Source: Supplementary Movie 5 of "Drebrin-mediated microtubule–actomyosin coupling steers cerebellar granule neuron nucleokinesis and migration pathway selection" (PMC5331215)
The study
The authors film granule neurons purified from postnatal day 7 mouse cerebellum, in culture and in brain slices, and study how microtubules and the actomyosin cytoskeleton interact during migration. They use drebrin, a protein that binds actin filaments and the microtubule plus-end protein EB3, as a starting point.

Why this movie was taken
It is one of a series of lattice light-sheet movies pairing drebrin with a second marker, here microtubules. Neurons cultured in conditions that recapitulate radial migration (along glia) express drebrin E-2xKO1 (red, drebrin) and MAPT (Tau)-Emerald (green, microtubules); no perturbation is described. Imaged 18–24 h after transfection. Single panel; each frame is a maximum intensity projection through the whole cell depth (0.2 µm steps), deconvolved. Stacks every 17 s; 200 frames, no clock in the frames shown. Scale bar 2 µm. The colours are taken from the matching figure legend. The paper does not say which cell in the field is the one to follow.

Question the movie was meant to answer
Where are drebrin and microtubules relative to each other in a migrating neuron, and does this change over time?

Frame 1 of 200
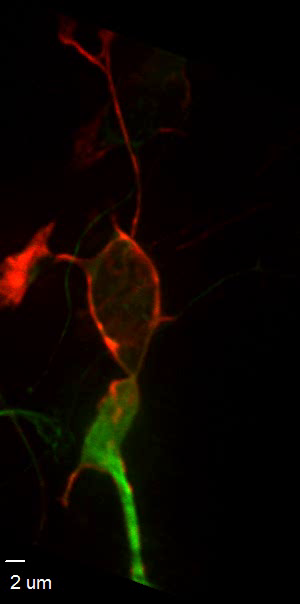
Migrating granule neurons move in a saltatory, two-stroke cycle. A leading process extends, the cytoplasm just ahead of the soma swells into a dilation that the centrosome enters, and then the nucleus and soma follow. Microtubules link the nucleus to the leading process, while actomyosin supplies contractile force. Drebrin binds actin filaments and the plus-end protein EB3, so it could couple the two. The movie pairs it with Tau, which decorates microtubules along their length, to ask where the two meet and whether that changes as the cell moves.

The central neuron is probably at rest between steps or preparing one, though a single frame cannot show motion. Drebrin lines the cortex of its oval soma, thickening at one flank near the lower end, and fills a thin, forked process at the opposite pole. The dim interior is probably mostly nucleus. Beyond a narrow neck, Tau-labelled microtubules pack a swelling and continue as a dense bundle into a thick process, while drebrin lies mainly along the swelling's edge, near the neck and in a side spur. I read this as a dilation and leading process, so migration would go that way, but a second cell abutting the soma remains possible.

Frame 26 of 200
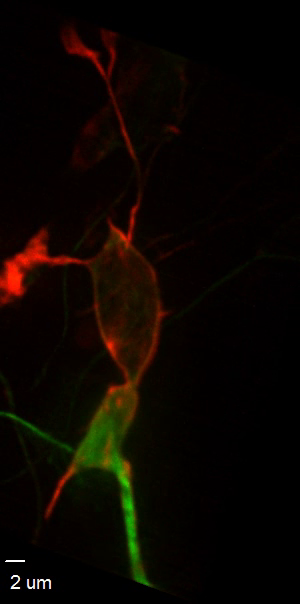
The neuron is still between steps: over about 7 minutes its soma rocks toward the swelling by roughly 1 µm and mostly returns, so the nucleus makes no lasting advance, and the neck stays narrow. The soma does become slightly more tapered at both ends, which could reflect tension along the axis. Drebrin's patch on the lower flank of the soma fades to a small remnant around frame 23, then recovers in the same place, suggesting an actin-rich site that recurs there; cortical dimming elsewhere is too variable to interpret.

Activity is concentrated at the periphery. The swelling's drebrin-rich spur bends, shortens and then regrows longer and straighter, while its base broadens. Tau-marked microtubules fill the swelling up to that base but largely stay out of the spur, so it is probably an actin-driven protrusion. At the opposite pole, drebrin-rich tips keep reshaping. Nearby, a Tau-positive neurite's splayed microtubules gather into one straight bundle that reaches the swelling, resembling growth-cone consolidation, though projection cannot prove contact.

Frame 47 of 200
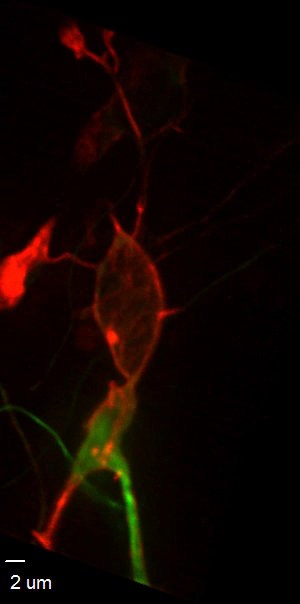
The neuron still has not taken a step: over about 6 minutes its soma holds position and the neck stays narrow, while actin-rich structures around it remodel. The drebrin patch on the soma's lower flank condenses into a compact, persistent spot, perhaps a local actin accumulation or adhesion, though its cause is unclear. A side process joining the soma to a drebrin-rich body thins and goes from nearly straight to wavy, suggesting it lost tension.

The swelling's spur thickens, lengthens by a micrometre or two and flares at its tip, now like a small growth cone; Tau-marked microtubules still largely stop at its base. The swelling slims and its margin arches between spur and leading process, perhaps pulled by both. Drebrin puncta gather at this fork late in the interval, overlapping the microtubule-rich region in projection, so the two may meet there.

Correction: the Tau-positive neurite now visibly continues past the spur's base, so it probably crosses the swelling rather than ending on it.

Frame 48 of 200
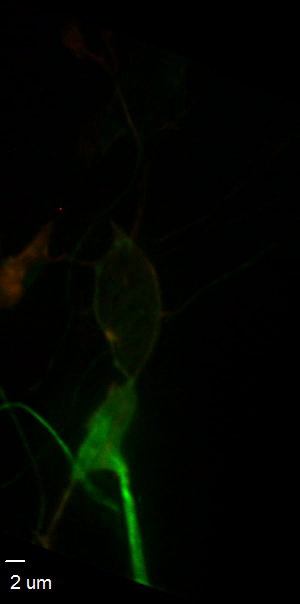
The neuron has not taken a step in these 17 s: soma, neck, swelling, spur and leading process keep their positions and shapes. Drebrin appears to collapse everywhere at once, including in the separate drebrin-rich body beside the soma. Actin disassembly would not hit unconnected structures equally while leaving their shapes intact, so this is almost certainly a change in display scaling or detection, and the fading of the fork puncta cannot be read as drebrin leaving.

With drebrin less dominant, Tau is easier to see in the soma, as a faint rim around the dark interior with a little more at the pole away from the swelling. This fits sparse microtubules caging the nucleus, as known in these neurons, though diffuse Tau in thin cytoplasm could look similar. Tau remains far denser in the swelling and leading process. The compact flank spot persists as the soma's strongest drebrin site, supporting a stable local accumulation.

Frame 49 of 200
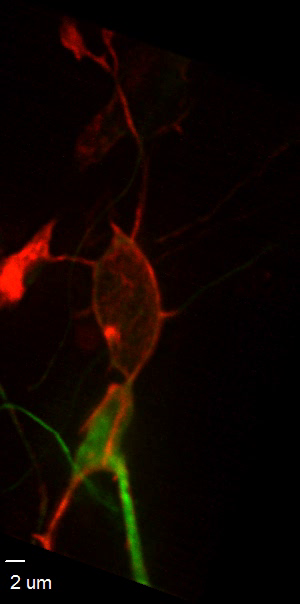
The neuron has still not stepped, and its drebrin distribution is essentially intact. Drebrin signal returns within 17 s across the soma cortex, the spur and the separate body beside the soma, all with unchanged shapes. Simultaneous regrowth of actin in all of these is implausible, so this supports the earlier reading that the dimming came from detection or display. Brightness across these two frames therefore says nothing about drebrin binding.

The arrangement is what matters. Drebrin forms two lengthwise streaks in the swelling, one along a margin and one running from the neck to the fork within the Tau-filled outline, then continues along the arched margin into the spur. These are probably actin-rich bundles flanking or overlying the microtubules, and could help brace or pull on the swelling, but a projection cannot show whether they touch. The thick leading process remains mostly Tau with only sparse drebrin puncta, while the soma's flank spot persists in place.

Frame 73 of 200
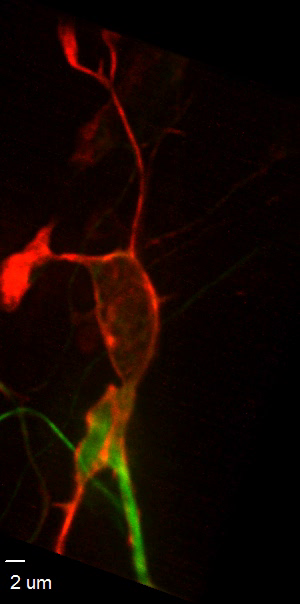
The neuron begins to change shape over these 7 minutes, perhaps preparing a step, but no nuclear entry into the neck is clear. The soma's rear pole first withdraws its small spike, then flattens abruptly in the last minute or so, ending about 1–2 µm closer to the swelling. The front hardly advances, although the neck looks broader.

As the pole flattens, the slack side process to the drebrin-rich body becomes straight and thick, its drebrin continuing along the rear cortex. This probably marks renewed tension, through actomyosin contraction or a pull from that body; a shared cause cannot be proved. The overall late drebrin brightening is not evidence. The flank spot persists but shrinks and elongates along the cortex, so it is less fixed than it seemed.

In the swelling, drebrin gathers at the fork and between the Tau-rich pool and leading-process bundle, strengthening the case for a persistent actin–microtubule interface there. The spur stays Tau-poor and sprouts a side filopodium.

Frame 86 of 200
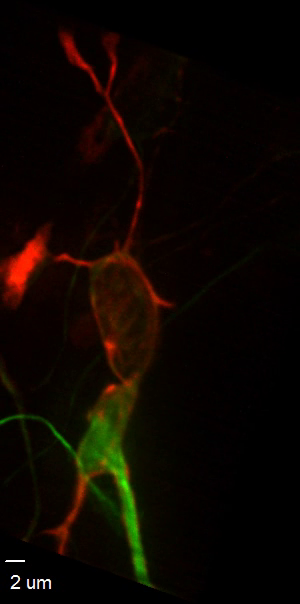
The neuron relaxes its rear rather than stepping: over nearly 4 minutes the flattened pole rounds into a dome, while the neck stays narrow and no nuclear entry is visible. The side process to the drebrin-rich body, taut at first, thins, kinks and tilts, so the tension inferred earlier was probably transient. Drebrin along one rear shoulder now runs into a thicker lateral spike, suggesting new actin-driven protrusion there.

The flank spot turns over: it collapses within one 17-second step after frame 74, then reforms at nearly the same place within about 80 s, first as a short branched structure. Drebrin dims more generally at the collapse, but the spot recovers while the lateral cortex keeps fading, so local turnover is likely. The site recurs, but its actin structure does not persist.

In the swelling, the drebrin streak between the Tau pool and leading-process bundle breaks into puncta and largely disappears, leaving some drebrin at the fork. Tau now spans that gap. Because the spur and flank spot stay bright by the end, this is probably local actin–drebrin remodelling, making the interface dynamic rather than fixed. Whether microtubules moved in or were merely unmasked is unclear.

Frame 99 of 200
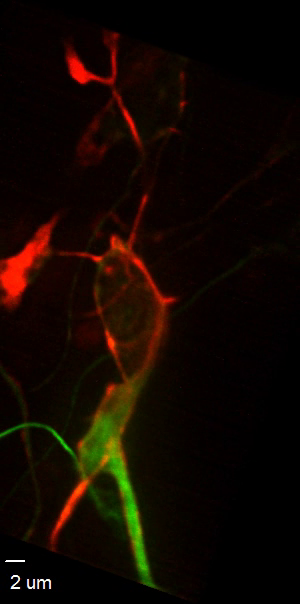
The neuron still shows no nuclear entry, and its soma slips back slightly: over nearly 4 minutes the rear edge of the dim, probably nuclear interior retreats by roughly 0.7 µm as a small spike at the domed pole thickens into a peak. The neck toward the swelling nevertheless broadens by about 1 µm on the lateral-spike side, where drebrin lines the cortex from shoulder to neck. Tension along the axis could produce this, though a slight tilt could look similar.

The long rear process loses drebrin at mid-length over the last few minutes, ending with a gap between a proximal stub and a distal piece whose branch swings sideways. It may have thinned, broken or left the imaged volume. A new thin drebrin line crosses the soma and extends past its outline, so it is probably a filopodium over or under the cell.

In the swelling, drebrin refills the fork, then forms a streak from the spur toward the leading-process bundle, overlapping Tau. The interface therefore recurs rather than disappearing. The spur loses its side branches and straightens. The flank spot compacts, then stretches along the cortex.

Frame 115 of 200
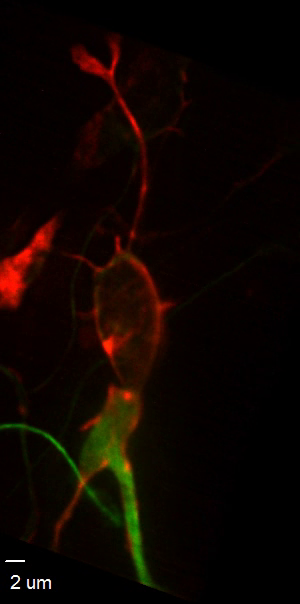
The neuron starts to move at the very end of these 4.5 minutes. The soma first holds its place, loses its rear peak and rounds into an oval. Then, from about frame 113, the rear of its dim, probably nuclear interior shifts forward by nearly 1 µm within about half a minute, while its front stays in place. The axial tension suggested earlier could be contributing, though neither force nor nucleus is labelled. The broadened neck keeps its width, with a drebrin spot at the swelling's squared end; two abutting cells remain possible.

Drebrin redistributes around the microtubule-rich fork. A patch forms on the outer side of the leading-process base, enlarges, then shrinks to a small spot, while the spur thins and loses drebrin relative to the flank spot. The swelling then extends a new drebrin-rich filopodium from its other margin. This looks like local actin turnover beside a comparatively stable Tau bundle, possibly as the spur's support wanes.

The long rear process becomes continuous again, so it had not broken. The side process loses its visible link to the drebrin-rich body, by detaching or thinning. The flank spot widens and sprouts branches over the soma.

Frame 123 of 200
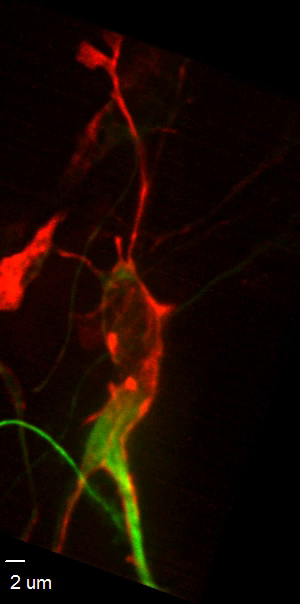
The neuron begins translocating its soma. Over these 2.3 minutes the rear of the dim, probably nuclear interior advances about 2 µm, near 0.9 µm per minute, and a Tau-containing pocket opens between it and the rear pole, which follows by less. The front of the interior barely moves, so it shortens from nearly 13 to about 10 µm; the nucleus may be compressed against the neck, or its front may be masked there.

At the same time the neck widens by roughly 2.5 µm on the lateral-spike side. Drebrin first appears as a diffuse haze along the front of the soma, then becomes a broad band running into the swelling's margin. It builds over several frames, so overall brightening cannot explain it alone. Local actin assembly, or cytoplasm pushed ahead of the nucleus, could produce this; a neighbouring cell's edge sliding over the soma would look similar. The cortex between rear pole and lateral spike straightens, suggesting tension along that side, while the flank spot loses its branches and lengthens without advancing.

In the swelling, Tau resolves into lengthwise bands with a drebrin streak between them, while the drebrin spot at its soma-facing end fades and reappears nearby, again showing a changing interface.

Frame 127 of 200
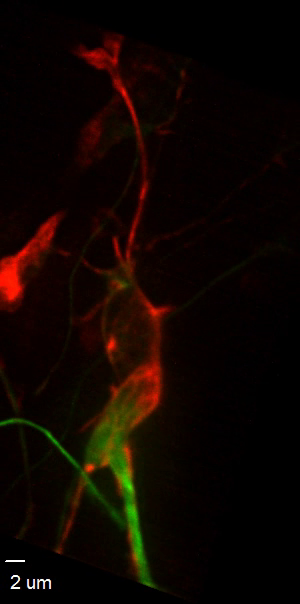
The soma keeps advancing for these 68 seconds: the rear edge of its dim, probably nuclear interior moves forward by another 0.7 µm or so, and the Tau-containing pocket behind it grows. Tau forms a small focus in that pocket only in the last frame, too brief to interpret.

Ahead of it, the swelling's soma-facing end reorganises. Its compact drebrin spot flattens abruptly within one 17-second step, and the drebrin band beside it then resolves into a rounded, oblique cap that bulges on the lateral-spike side, with a sharp rim against the dim interior. Tau under the cap is intermediate between soma interior and swelling. The front of the interior may therefore be starting to push in beneath an actin-rich cortex, or the swelling's own actin-rich end may be spreading along the soma's front. The sharp rim would also fit two abutting cells.

At the fork, drebrin first forms a short streak, then a spot, then a brighter spot at the spur's base, while the Tau bundle holds its course. This could be sliding or assembly at successive sites, and it again suggests actin turns over faster than the microtubule array. The flank spot shrinks in place.

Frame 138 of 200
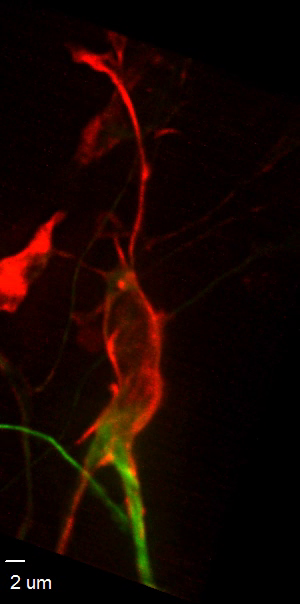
The neuron probably pushes its nucleus through the former neck. In the first two minutes the soma-facing edge of the Tau-rich pool retreats toward the fork by about 2 µm, and the region it leaves darkens: Tau there falls from over three times the soma interior's level to about 1.7 times. The rear of the interior, having advanced first, now pauses. A neighbour sliding over the swelling could not darken Tau in a maximum projection, so microtubules were displaced. An actin lobe excluding them could also do this, but the earlier advance of the rear favours the nucleus and weakens the two-cell reading.

Drebrin coats this advancing lobe while it changes form: the sharp-rimmed cap breaks into a mesh with bright spots, then lengthwise streaks, and finally a diffuse band. The outer cortex now runs smoothly from soma into swelling. Along the opposite side, the flank spot grows a tail toward the swelling's margin while its head stays put, probably by actin bundling along the cortex. At the rear, Tau's brief focus disperses within its pocket, while a drebrin spot forms and shifts there.

At the fork, drebrin builds an arch between spur and leading process, with transient puncta along the Tau bundle. The swelling's side filopodium thickens.

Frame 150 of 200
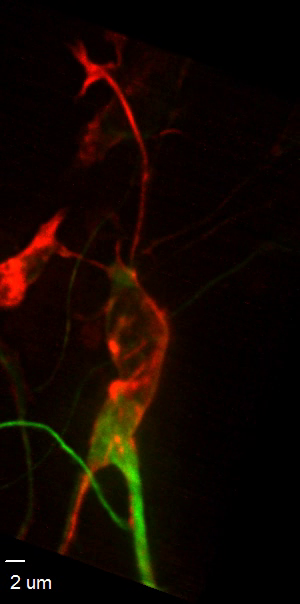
The neuron's advance stalls and partly reverses over about 3.4 minutes. The dim, probably nuclear interior holds its place until about frame 143, then both its front and rear edges slip back by roughly 0.7–0.9 µm, and Tau refills the swelling behind it. Backward nuclear steps are common in these neurons (PMC11310688).

The slip accompanies a rebuilding of actin at the junction. The swelling's side filopodium shortens over about two minutes and is lost. Just behind it, drebrin thickens along the margin, then spreads into a bright transverse band, with oblique streaks over the soma, and the bulging outer cortex flattens. The band could be contractile, cinching the junction and squeezing the nucleus back, but myosin is not imaged and the timing does not show cause.

At the fork, drebrin moves from the arch to spots at the spur's base, then to puncta and a thin streak within the Tau-rich region. The leading-process bundle holds; its dimming in frame 141 alone affects all Tau at once and is a detection lapse. Tau also persists in the rear-pole pocket, consistent with microtubules or cytoplasm left behind the nucleus. The side process again links to the drebrin-rich body and thickens.

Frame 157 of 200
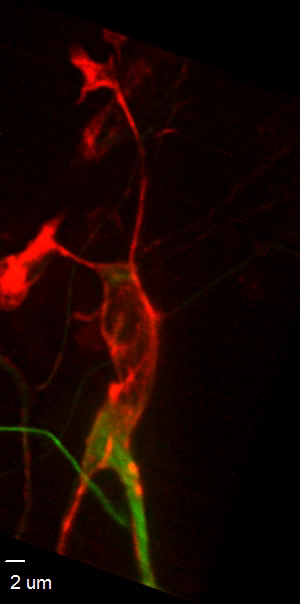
The neuron stretches along its axis over these 2 minutes. The front of its dim, probably nuclear interior creeps forward again by about 0.4 µm, and Tau thins once more just ahead of the former neck, while the rear edge slides back by a similar amount. Meanwhile actin shifts from the junction to the rear and lateral cortex. The transverse drebrin band thins, leaving a margin spot and an oblique streak, so any cinching there was brief. The flank spot fades sharply between frames 153 and 155, leaving a thin rim while other cortex stays bright, which again points to local turnover.

At the same time the rear pole loses its short spike and broadens, squeezing its Tau pocket into a transverse band. The thickening side process now merges with a concave rear edge, and drebrin runs unbroken from the long rear process down the flattened lateral shoulder. Tension between these anchors probably stretches the rear, opposing forward movement, though cell rotation could look similar.

At the fork, puncta give way to a streak from the spur's arch into the Tau-rich pool. Bright drebrin puncta also appear farther out along the outer side of the leading-process base, by transport or successive assembly, while the Tau bundle holds its course.

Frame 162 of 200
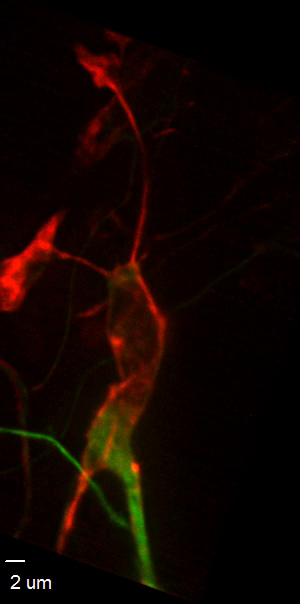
The neuron releases the stretch across its rear within about a minute, and its soma resumes a slow advance: the rear edge of the dim, probably nuclear interior moves forward by about 0.3 µm while its front holds the ground gained. The side process thins and its broad, concave base pulls in as the flat rear edge narrows to a rounded pole, so the anchoring I inferred was at most brief. As this happens, a compact drebrin spot appears where the process joins the soma, brightens beside the Tau pocket over about 34 s, then disperses within one 17-second step. The flank spot only dims in that step, so detection alone cannot explain the loss; local actin turnover, perhaps with contraction, is more likely. The soma also shifts slightly toward the lateral shoulder.

The flank spot re-forms from a branched patch, again at nearly its old site. At the junction, drebrin spreads from the bright margin spot into an oblique band across the dim interior and along the swelling's margin. The streak in the Tau-rich pool lengthens, while puncta at the leading-process base fade and one reappears; the Tau bundle holds its course.

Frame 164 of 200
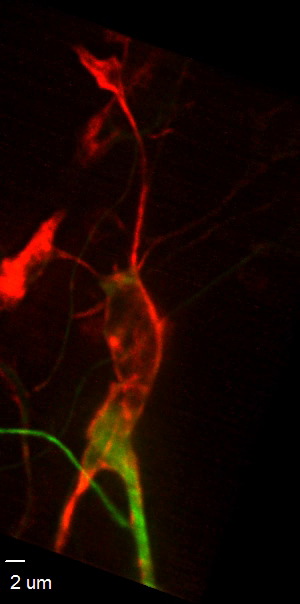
The neuron inches forward again over these 34 s: both edges of its dim, probably nuclear interior shift toward the fork by about 0.3 µm, close to the limit of what can be followed. Tau just beyond the former neck is now almost as low as in the soma interior, so the nucleus probably reaches into the former swelling.

The rear changes shape at the same time. The side process is nearly straight at 17 s, then bows as its link to the soma thins, suggesting lost tension. The narrowed rear pole meanwhile broadens, its Tau pocket spreads toward that process, and drebrin forms a short band with a small bud along the rear edge. Renewed widening as the process slackens argues against a pull from it alone; local cortical remodelling or slight cell rotation is more likely.

At the junction, drebrin's oblique band opens into a mesh around a dim patch, again showing a short-lived network. The bright punctum at the leading-process base disappears within one 17-second step even as drebrin brightens elsewhere, so detection loss cannot explain it. The streak in the Tau-rich pool then weakens, while the leading-process Tau bundle holds its course. The flank spot compacts in place.

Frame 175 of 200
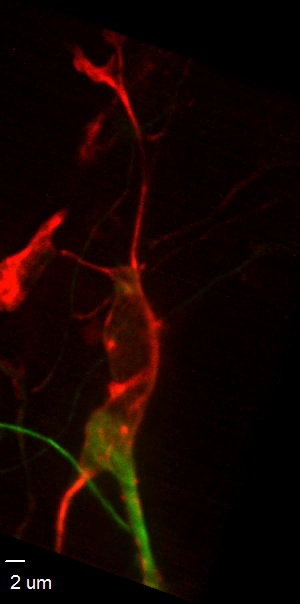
The neuron advances through its own actin-rich junction over these 3 minutes. The rear and front of the dim, probably nuclear interior move forward by about 0.6 and 1 µm, and Tau just beyond the former neck stays close to the soma-interior level, so the Tau-filled pool is pushed nearer the fork.

Across this moving body the neuron builds a drebrin cable that does not move with it. The junction mesh first collapses to a hook, then to a small spot on the flank side. Within the next 34 s or so drebrin forms an oblique bar from the thick lateral cortex to that spot, which then swells into a wedge. The dim interior lies on both sides of it, so the cable probably runs over or around the nucleus. Actin bundling, perhaps with contraction, is likely, though projection cannot show its depth.

In the swelling, drebrin's fork spot and the streak through the Tau-rich pool fade. Along the outer margin, drebrin marks a small shoulder, then a spot nearer the leading-process base, which disappears; the Tau bundle holds its course. The spur changes from straight to bowed, suggesting it lost tension or its tip shifted. At the rear, a drebrin spot beside the Tau pocket reappears for about a minute, then disperses as the pole tapers and the side process straightens.

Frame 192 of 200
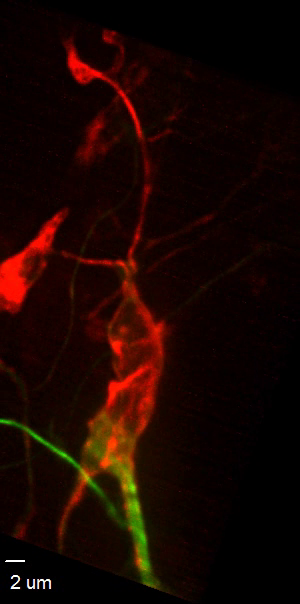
The neuron draws its rear in behind the advancing nucleus. Over nearly 5 minutes the rear edge of the dim, probably nuclear interior moves forward by another half micrometre or so while its front gains little. In the last minutes the rear pole, left behind with its shrinking Tau pocket, is drawn into a slim cone. This looks like a trailing process forming as cytoplasm is squeezed out, though cell rotation may add to it.

The drebrin cable keeps its place across the dim interior. It thins and turns diffuse by frame 181, then returns as an oblique bar anchored at almost the same flank site, with lengthwise streaks and a mesh in the cortex ahead of it. Local turnover at a recurring anchor is likely, and contraction is possible. Tau just beyond the cable falls to the soma-interior level, so the nucleus probably fills both sides.

In the swelling, drebrin weakens, then forms two bright lengthwise streaks by frame 186. These reduce to a chain of spots reaching the fork, alongside Tau that still runs into the leading process. The interface has therefore recurred again, with drebrin changing faster than the microtubule array. The spur thins and dims, most at its far end, while the cable brightens, suggesting local actin loss.

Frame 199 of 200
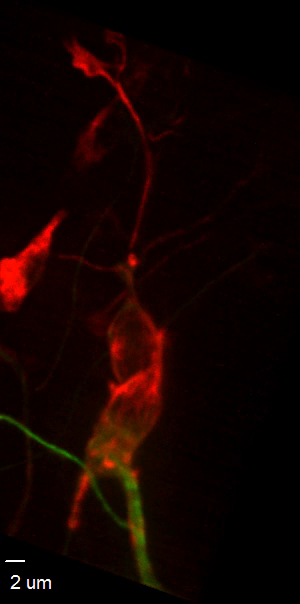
The neuron continues its slow advance over these 2 minutes: the rear of the dim, probably nuclear interior moves up by roughly another 0.5 µm and rounds off, leaving a narrow, Tau-containing tail behind. The drebrin cable still crosses this interior rather than bounding it. It keeps its flank anchor as drebrin broadens from a bar toward a sheet fanning into the lateral cortex, while the lengthwise streaks ahead of it give way to a mesh and then haze. This fits actin reorganising around a stable anchor, possibly under contraction. The flank spot frays and thins, then compacts again at its usual site.

The spur, thin and dim before, retracts by about 1–2 µm into a knob-ended stub. The drebrin in its knob is therefore probably concentrated by retraction rather than newly assembled. At the rear, a compact drebrin spot appears at the base of the long process, which stays connected.

At the fork, drebrin passes from a chain of spots to a curved streak, back to a chain and then a spot, all overlapping Tau. Tau, dimmer everywhere by the end, is now confined to the fork side of the swelling and the leading process, where the interface again recurs with drebrin changing faster than the microtubule array.

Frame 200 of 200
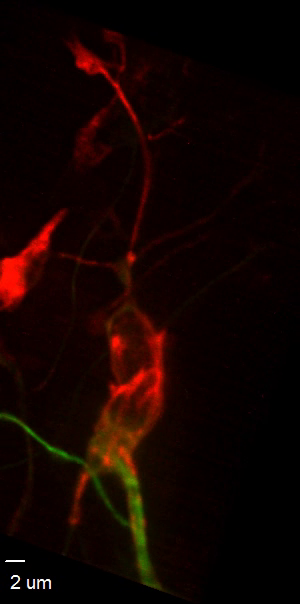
The neuron ends the movie with its nucleus probably partway through the former neck, and its actin network still reorganises within 17 s. Drebrin in the sheet resolves into a sharp oblique cable, held at the same flank anchor, with a shorter streak branching off the lateral cortex. The dim interior extends on both sides of the cable. Bundling or local turnover is likely, and contraction is possible. At the outer side of the leading-process base, two separate drebrin spots give way to one streak beside the Tau bundle, while the fork spot shrinks. Assembly along an existing bundle probably explains this better than sliding. The rear spot dims above the Tau-containing tail as the flank spot compacts.

Over about 56 minutes the rear of the interior has moved some 6–7 µm and its front about 4 µm, past a flank spot that stayed put. In other granule neurons the soma likewise slides past fixed adhesions (PMC4289176), though this spot is not shown to be one. Drebrin and Tau mostly occupied separate domains, cortex, neck and spur versus leading process, and repeatedly met in the swelling, especially near the fork. Projection cannot prove molecular contact; two abutting cells now seem unlikely.

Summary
Migrating granule neurons use microtubules to link soma and leading process, and actomyosin to provide force. Here Tau packs the swelling and leading process, while drebrin marks the cortex, spur and changing bands.

For about 32 minutes the soma only rocks by a micrometre or so. From frame 113 the neuron steps. The rear of its dim, probably nuclear interior advances about 3.5 µm in 4 minutes (frames 113–127), near 0.9 µm per minute, and leaves a Tau-containing pocket behind. The neck widens and drebrin builds a cap there (123–127). The front then follows, as the soma-facing edge of the Tau-rich pool retreats about 2 µm (127–134). At 143–157 the rear slips back by up to about 1 µm while a drebrin band spans the junction; a slower advance then resumes to the end. In all, the rear moves some 6–7 µm and the front about 4 µm while the fork stays put. The interior ends on both sides of a drebrin cable, with a thin tail behind. The nucleus is unlabelled, but in a maximum projection an overlying cell could not darken Tau, so two abutting cells are unlikely.

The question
The movie answers this partly. Drebrin and Tau mostly occupy different domains: drebrin the soma cortex and spur, Tau the swelling and leading process (frame 1). They adjoin or overlap in the swelling, especially at the fork. That interface changes: a drebrin streak divides the Tau regions at 73, is largely gone by 86, refills by 99, runs lengthwise at 162 and becomes spots and streaks at 200. The larger change comes with the step. Drebrin around the neck roughly doubles while it stays level over the rear soma, and Tau just ahead of the neck falls from about three times the soma interior's level to equal it, as the Tau pool is confined nearer the fork. The leading-process bundle keeps its course. Projection cannot establish contact and Tau does not report plus ends. Single-frame lapses of drebrin (48) and Tau (141) show that brightness alone is unreliable.

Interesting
First, the flank drebrin spot repeatedly vanishes and reforms within about a micrometre of one site while the soma moves past it, so it shifts from near the soma's front toward its rear. It may mark a substrate adhesion whose actin turns over; granule neuron somata slide past adhesions before these disassemble (PMC4289176). Confidence is moderate; image it with paxillin and measure traction.

Second, drebrin accumulates where the nucleus probably passes, and the nucleus slips back as a transverse band forms (143–150). Actomyosin there could help the passage, resist it, or simply line the bulging cortex. Backward nuclear steps also occur without such evidence of cinching (PMC11310688). Confidence is low to moderate. Add nuclear, membrane and myosin II markers, view the unprojected stack, then cut the band or cable by laser.

Third, the spur stays Tau-poor and loses its far end from about frame 180, while the Tau-rich leading process persists. Microtubule entry may stabilise one branch over the other, or the spur may simply have lost adhesion. Confidence is low from one cell. Track EB3 in many forks, and locally stabilise or depolymerise microtubules in one branch, with and without drebrin.

